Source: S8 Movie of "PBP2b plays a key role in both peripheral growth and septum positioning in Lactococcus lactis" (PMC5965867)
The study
The authors use fluorescent fusions, mutants and β-lactam antibiotics to examine how the cell wall synthase PBP2b and the cytoskeletal division protein FtsZ take part in cell elongation and division, in normal cells and in filaments.

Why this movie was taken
It is an additional example of FtsZ imaging after the removal of methicillin. Cells of strain NZ3900 carrying plasmid pGIBLD031 (nisin-inducible FtsZ-Venus) were first grown with methicillin (1 µg/ml) to make filaments, then moved to methicillin-free agar pads and filmed. This is the fluorescence channel only, in a single panel: yellow is FtsZ-Venus. Cell outlines are not shown here; the matching phase-contrast film is probably S7 Movie. The methods give one picture every 10 min for 90-120 min for FtsZ-Venus time-lapses, but it is not certain that this applies to this movie. No clock or scale bar is visible in the two frames checked. Brightness scaling may differ between frames.

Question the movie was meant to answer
Where is FtsZ in a filament once methicillin is removed, and does its distribution change over time?

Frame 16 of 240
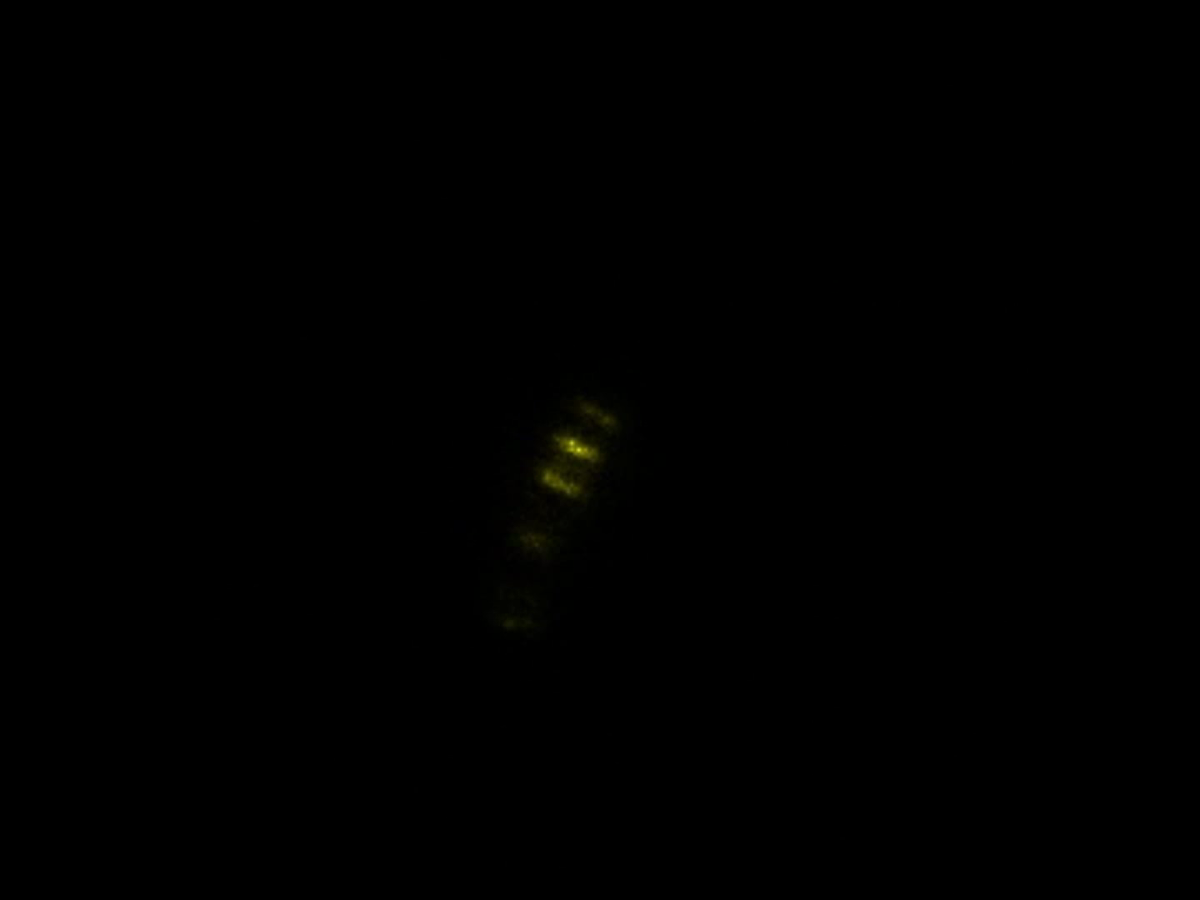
FtsZ in this *Lactococcus lactis* filament is gathered into several separate transverse assemblies, so it keeps a ring-like organization even though the cell was grown under a drug that makes it filament. FtsZ is a tubulin-like GTPase that polymerizes under the membrane. In ovoid bacteria it normally forms a midcell ring that recruits wall synthases, both for the septum and for the peripheral growth that elongates the cell, in which PBP2b takes part. Methicillin probably blocks septal synthesis, likely through a PBP2x-type enzyme, while elongation continues, so potential division sites accumulate without being completed. With the drug gone, the film asks whether FtsZ stays at these sites, moves, or is used to divide the filament.

FtsZ-Venus forms about five bands or patches along one axis, most lying across it as expected of rings seen edge-on. They are unequal: two neighbouring bands hold the most FtsZ, a weaker one lies beyond them at the near end, and two faint, more widely spaced patches lie toward the other end. In the matching phase-contrast film the filament is still one body with a single waist, about 30% narrower than its widest part, and the first of the faint patches sits in it. That patch was a stronger band, relative to its neighbours, one image earlier, so FtsZ is probably leaving a septum that is already closing. The other sites are not pinched. The patch nearest the far end could be young, disassembling or out of focus, since Venus reports only where FtsZ is.

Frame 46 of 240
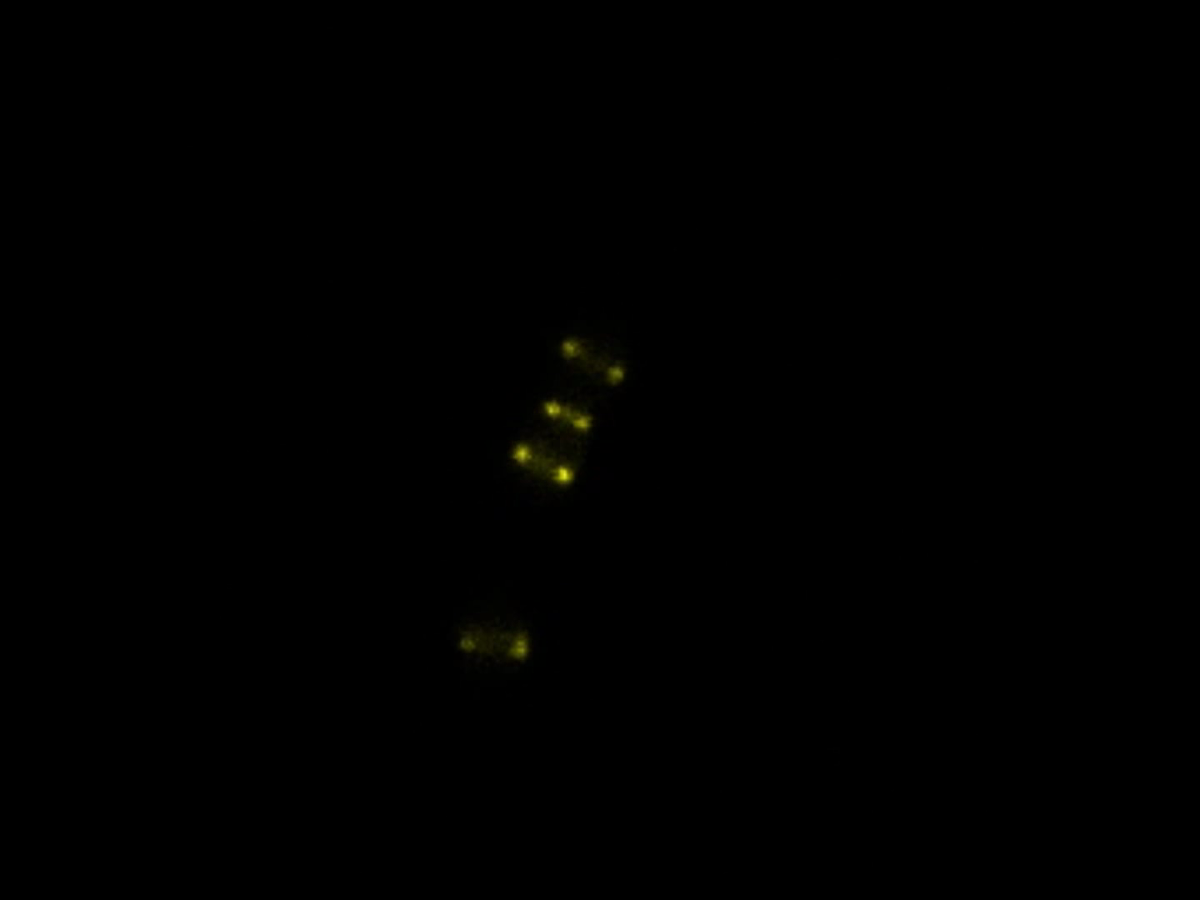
The filament has made its first division, in the long gap before the far-end ring, while the rest keeps elongating. The faint FtsZ patch in that gap faded out in the intermediate step, when the outline was still broadly joined at its waist, and the matching phase-contrast film now shows two cells almost pinched apart there. FtsZ therefore left before the outlines separated, as expected when a ring follows an inward-growing septum. Its freed subunits probably joined rings on either side. The end ring has strengthened, so I read it as young.

Four well-defined rings remain in the same order. Distances between neighbours have grown by about 30-60%, in the intermediate step as well, while the near-end pole stayed almost the same distance from the first ring. New wall is therefore being added among the division sites, carrying the rings apart, and not at that pole. Most bars now resolve into paired spots, as expected when a hoop under the membrane is seen from the side. The rings may be condensing, although a focus shift could sharpen them too. The second ring is narrower than its neighbours, mainly because they widened, and the outline is about 15% narrower there, so constriction has probably begun at that site.

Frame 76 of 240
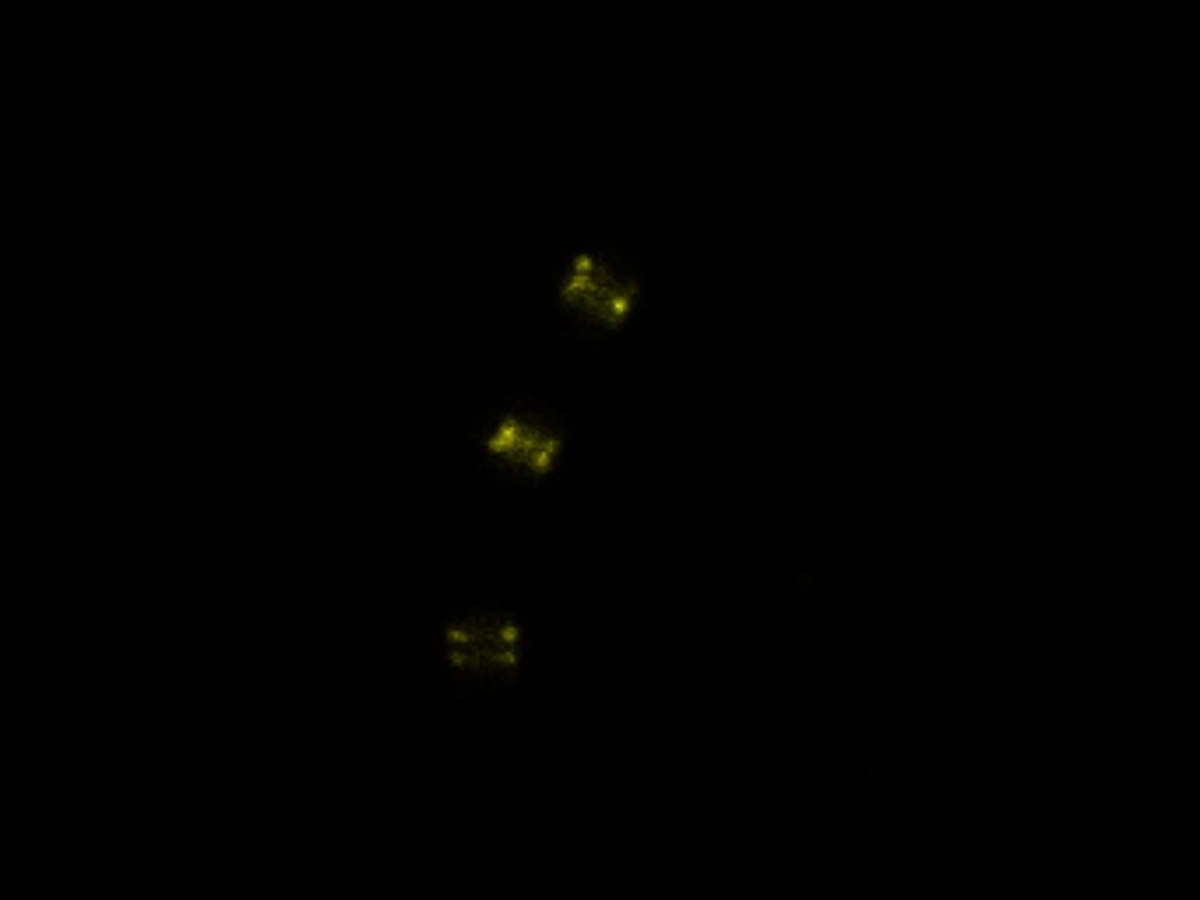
The filament has now divided at its second site too. That FtsZ ring shrank to a small central spot and then vanished, as expected when a ring follows an inward-growing septum until it closes. While FtsZ was already a spot, the outline in the matching phase-contrast film was only about a third narrower than normal, so the septum probably grew inward ahead of the splitting of the outer wall. Now the outline is deeply pinched and three cells lie in a chain, each with one FtsZ site. Septal synthesis has therefore probably resumed here after methicillin removal. The flanking rings moved apart by about half, while the next gap and the distance to the near-end pole grew only slightly, so new wall and pole formation was concentrated around this site.

The remaining rings have not clearly constricted. The two flanking ones keep about the same width but are becoming thick, doubled bands along the cell axis. The far-end ring, furthest along, is now two parallel rings slowly separating, perhaps carried apart by peripheral wall synthesis between them. Such pairs could mark division sites for future daughters; a loosened helix could look similar in the blurrier bands. FtsZ freed from the closed site probably joined these rings, but brightness alone cannot show it.

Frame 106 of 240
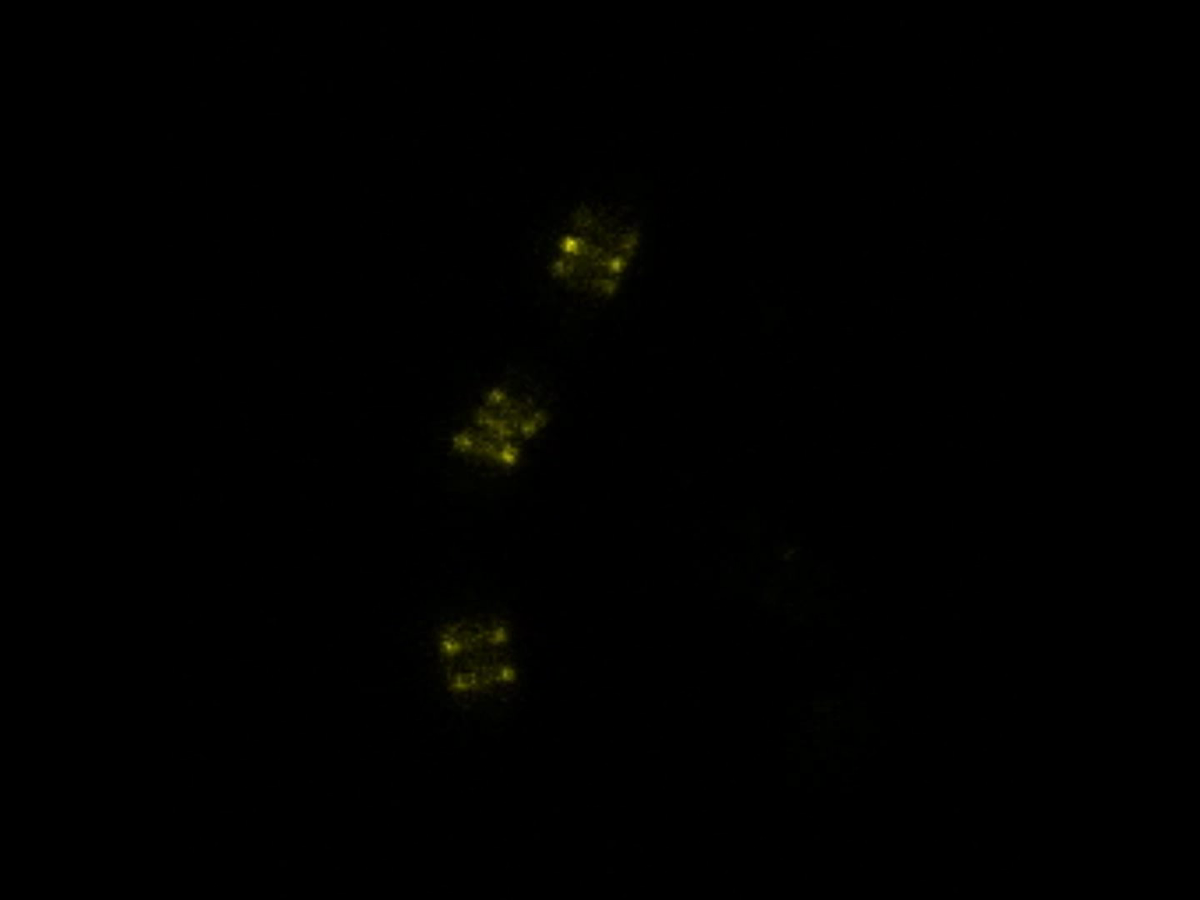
Each remaining FtsZ site, one near the middle of each of the three cells, is now splitting into separate rings, probably as peripheral wall synthesis inserts new wall between them. The far-end pair moved apart steadily, by roughly 70%, with little change in ring width. The middle site has opened into two outer rings with FtsZ strands or a faint ring between them. The near-end site shows a brighter central band with weaker bands on both sides. This resembles pneumococcus, where new FtsZ rings move out from the mature septal ring early in division toward the equators of the future daughters [PMC6386697].

Centres of neighbouring sites also moved apart, but the gaps between their facing rings barely changed. In the far-end cell, separation of the two rings accounts for more than half of the cell's lengthening. Elongation therefore seems to follow FtsZ: earlier it was concentrated around the closing second site, and now it lies within and just around the splitting ones. Parallel separation argues against a loose helix at the far end, but it remains possible in the middle. No site clearly constricts, so the cells appear to be elongating and marking new sites faster than they close septa.

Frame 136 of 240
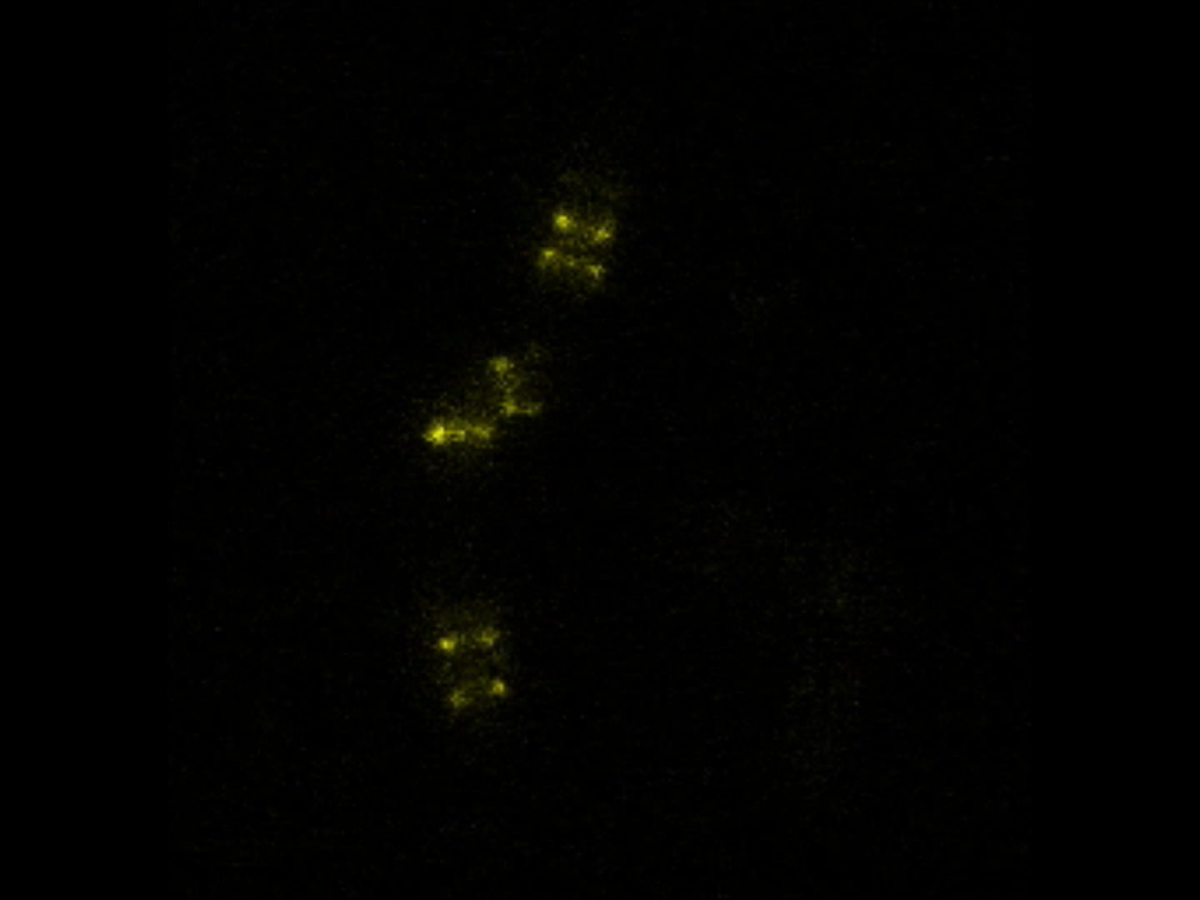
The cells keep elongating in a zone around each FtsZ pair, while the gaps between facing rings of neighbouring sites change by less than 10%. Ring spacing grew by roughly a third at the far end and more than half at the near end. In these two cells, less than half of the lengthening falls between the sister rings; most of the rest lies just outside the pair, so wall is probably inserted on the flanks as well. One ring of each end pair narrowed by about 15-20% and its sister by less than 10%. That may be early constriction, but no septum is closing yet.

At the near-end site, FtsZ has concentrated in two nearly equal parallel rings. The outermost third band is now a weak, full-width haze, but it has kept its distance from the old pole, so it probably persists as a young site on older wall.

The middle cell is bending between its two rings, with a notch in its outline there in the matching phase-contrast film. Its far-side ring is compact and bright and has turned about 20 degrees with its half of the cell. The near-side ring looks patchy, but its spots run across the other half, which has swung toward lying crosswise to the chain. It is therefore probably a ring turned with that half, still remodelling, while the daughter halves hinge apart.

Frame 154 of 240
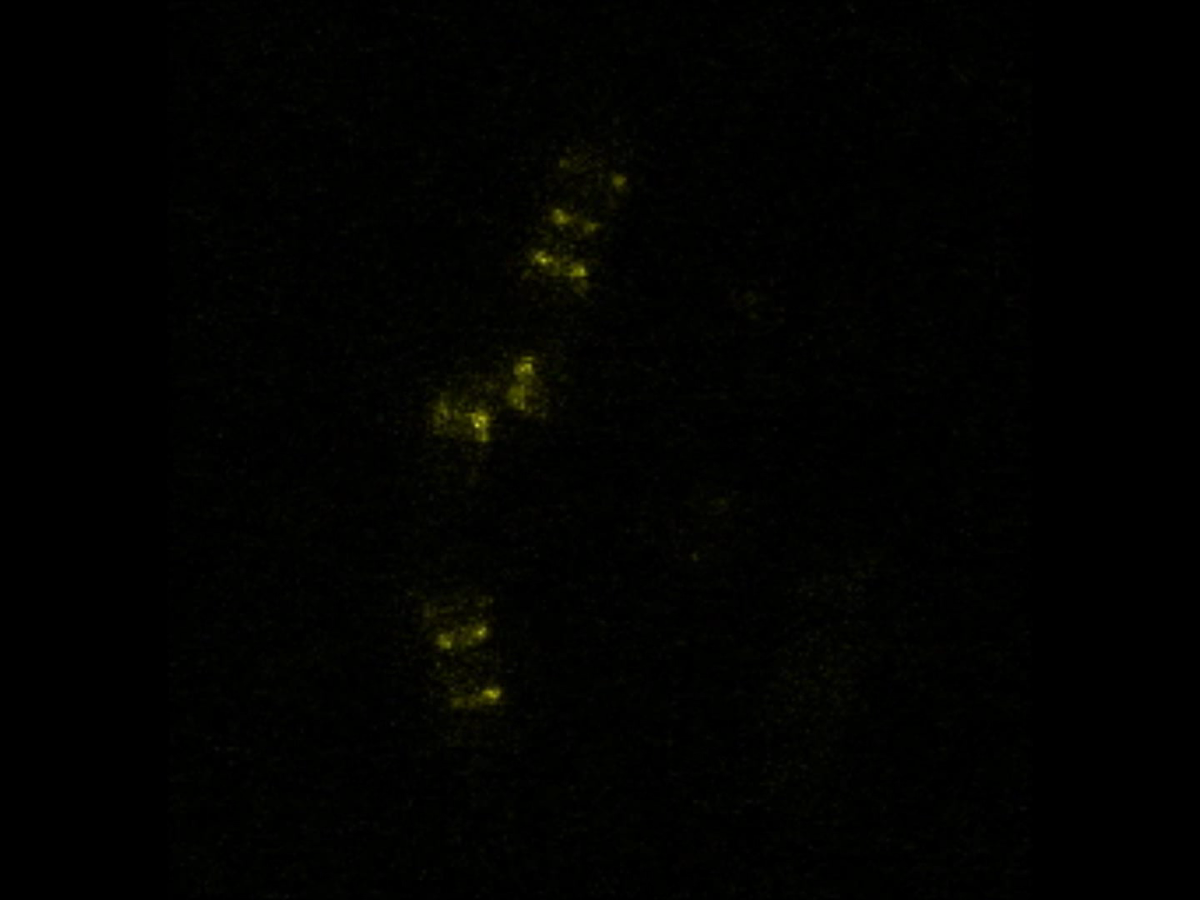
The filament's end cells are now constricting at their established rings while FtsZ begins assembling new ones beyond them. In both the near- and far-end pairs, the rings narrowed by roughly 20-25% as their spacing grew by about the same fraction. The matching phase-contrast film shows shallow waists, up to about 15%, at all four of these rings and not midway between sisters. So each sister ring is becoming a division site of its own while elongation continues around the pair, though no septum has closed.

Weak, wider FtsZ bands flank these pairs on wall that is not pinched: one at the outer side of the near-end pair, where two edge spots mark a probable ring, and one on the inner side of the far-end pair, with perhaps a fainter one beyond its outer ring. Their width and position suggest young rings for the next midcells.

The middle cell has folded sharply. Its near-side half now lies nearly crosswise, so the two spots there, though roughly in line with the chain, run across that half and mark a narrowed ring close to the hinge. The far-side ring has become a diffuse band with one bright spot. The outline is also narrow at the hinge, so this cell is probably dividing there as it bends, although tilt could account for part of the FtsZ pattern.

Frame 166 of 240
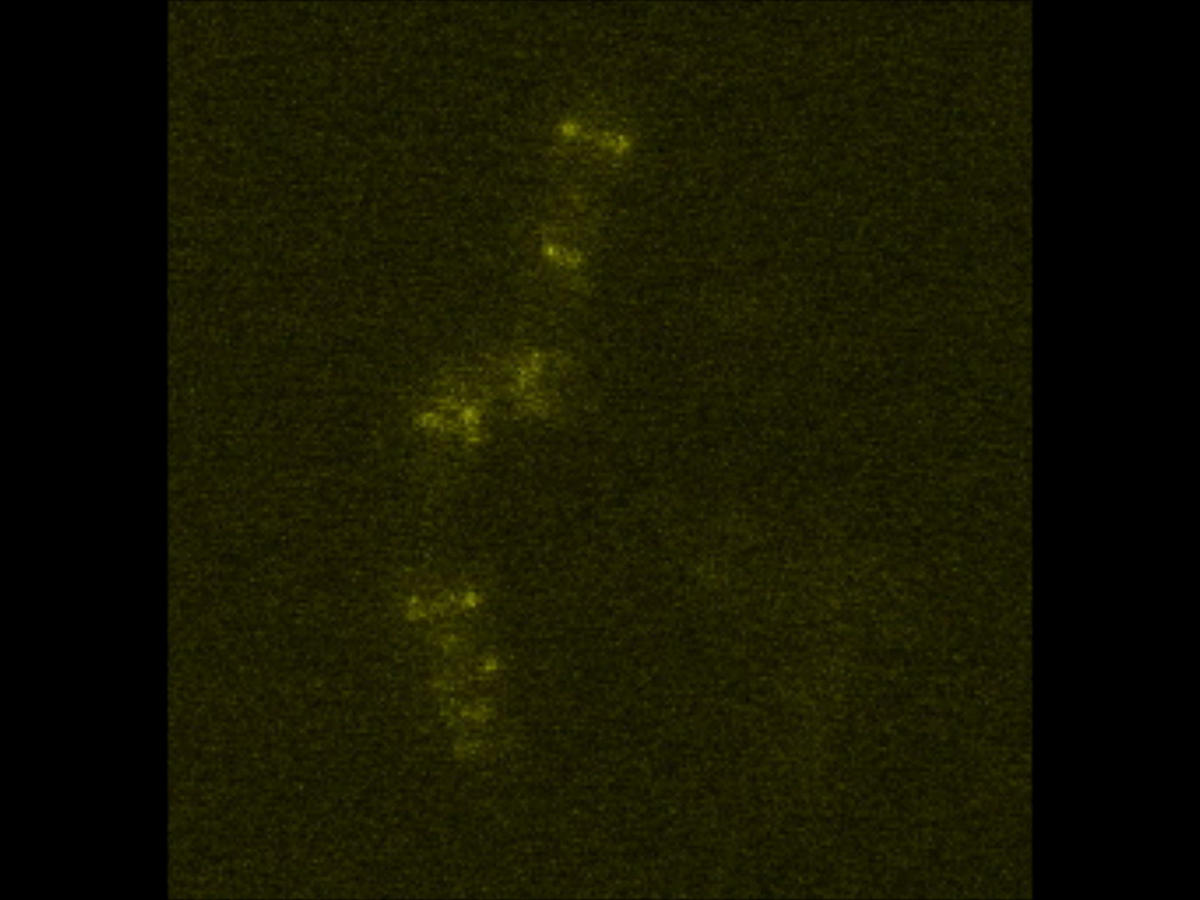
FtsZ is now moving from older rings, which are constricting, to young rings that were only faint before. In the near-end pair, the inner ring narrowed by a third to a half, while its outer sister is reduced to haze. The wide outermost band there has become the strongest FtsZ assembly at that end. At the far end, both sister rings dwindled to weak, narrow patches as the wide band on their inner side strengthened. A spot and faint patch between the sisters may mark another new ring. The matching phase-contrast film shows clear waists at the sister-ring sites of both end cells, up to about a quarter narrower than the rest, while the wide bands lie on wall that is not pinched.

This probably reflects closing septa releasing FtsZ subunits, which repolymerize at the next midcells. The stronger background means the signal is weak or rescaled, so only relative brightness within the frame is useful, and some older rings may be hidden rather than gone. The daughters are still joined, so septa are closing and not yet complete.

The middle cell is constricting as well, although its FtsZ is irregular. Its far-side assembly, with two edge spots, sits at a waist, and the diffuse near-side one lies next to the narrow hinge.

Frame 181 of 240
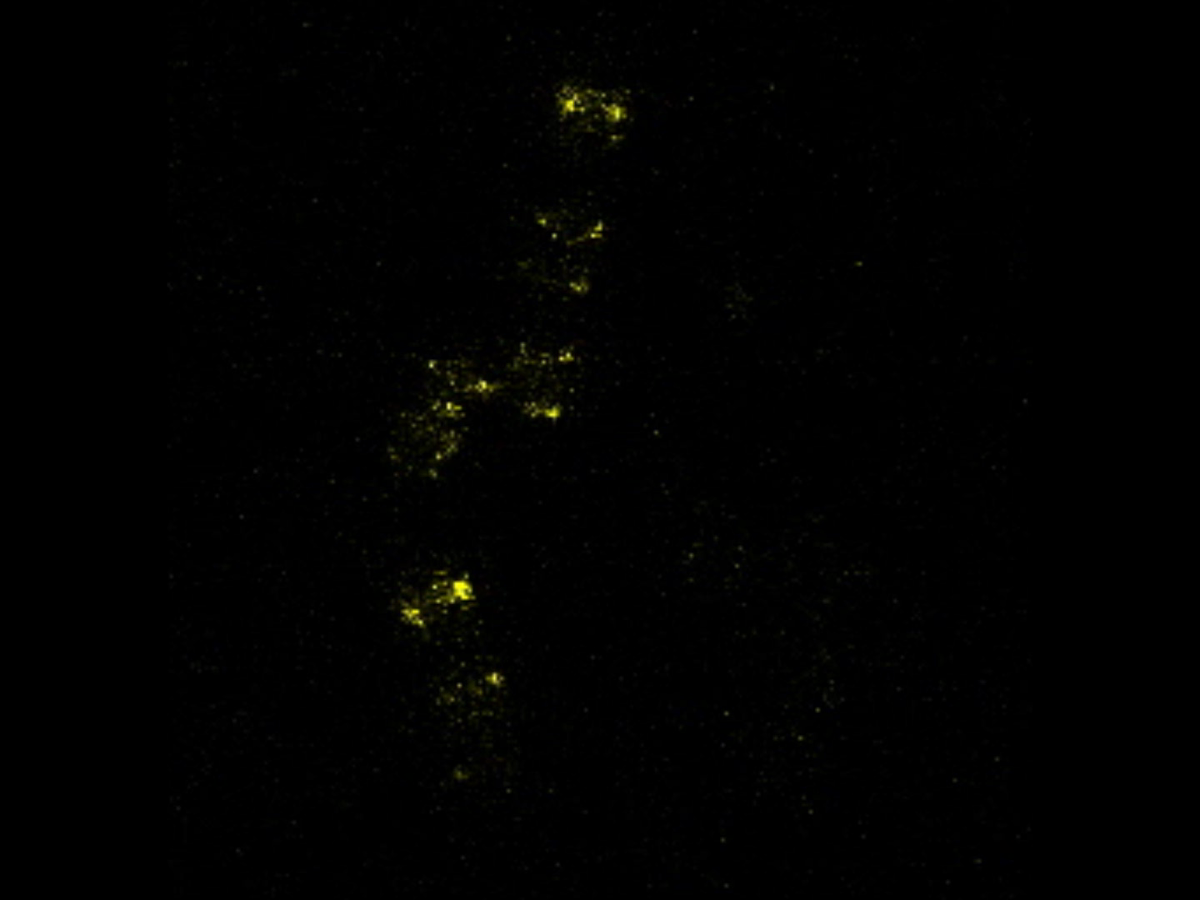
FtsZ has largely left the narrow, closing rings and reassembled at full-width sites, as expected when finishing septa release subunits for the next midcells. The matching phase-contrast film confirms the division pattern: deep necks now stand where the sister rings were, cutting each end cell into two outer daughters and a small compartment between them. At the near end, the narrow inner ring is replaced by two bands about twice as wide, one in the small compartment and one in the inner daughter. At the far end, both narrow sisters have gone, while the spot and faint patch between them persist as a wide, tilted band in the small compartment, supporting a new ring there. The strong wide bands at both ends sit within the larger daughters, with concentrated edge spots.

The middle cell is following the same plan, folded. A small compartment has appeared between its two halves, with a tilted FtsZ band in it and a diffuse assembly in the far-side daughter. On the near side, the two rows of FtsZ lie on opposite edges of a daughter that has swung crosswise, so they are more likely the two sides of one or two rings across it than two rings along the chain. Duplication and use of division sites therefore continue after drug removal. The darker, clipped background could hide weak remnants of old rings.

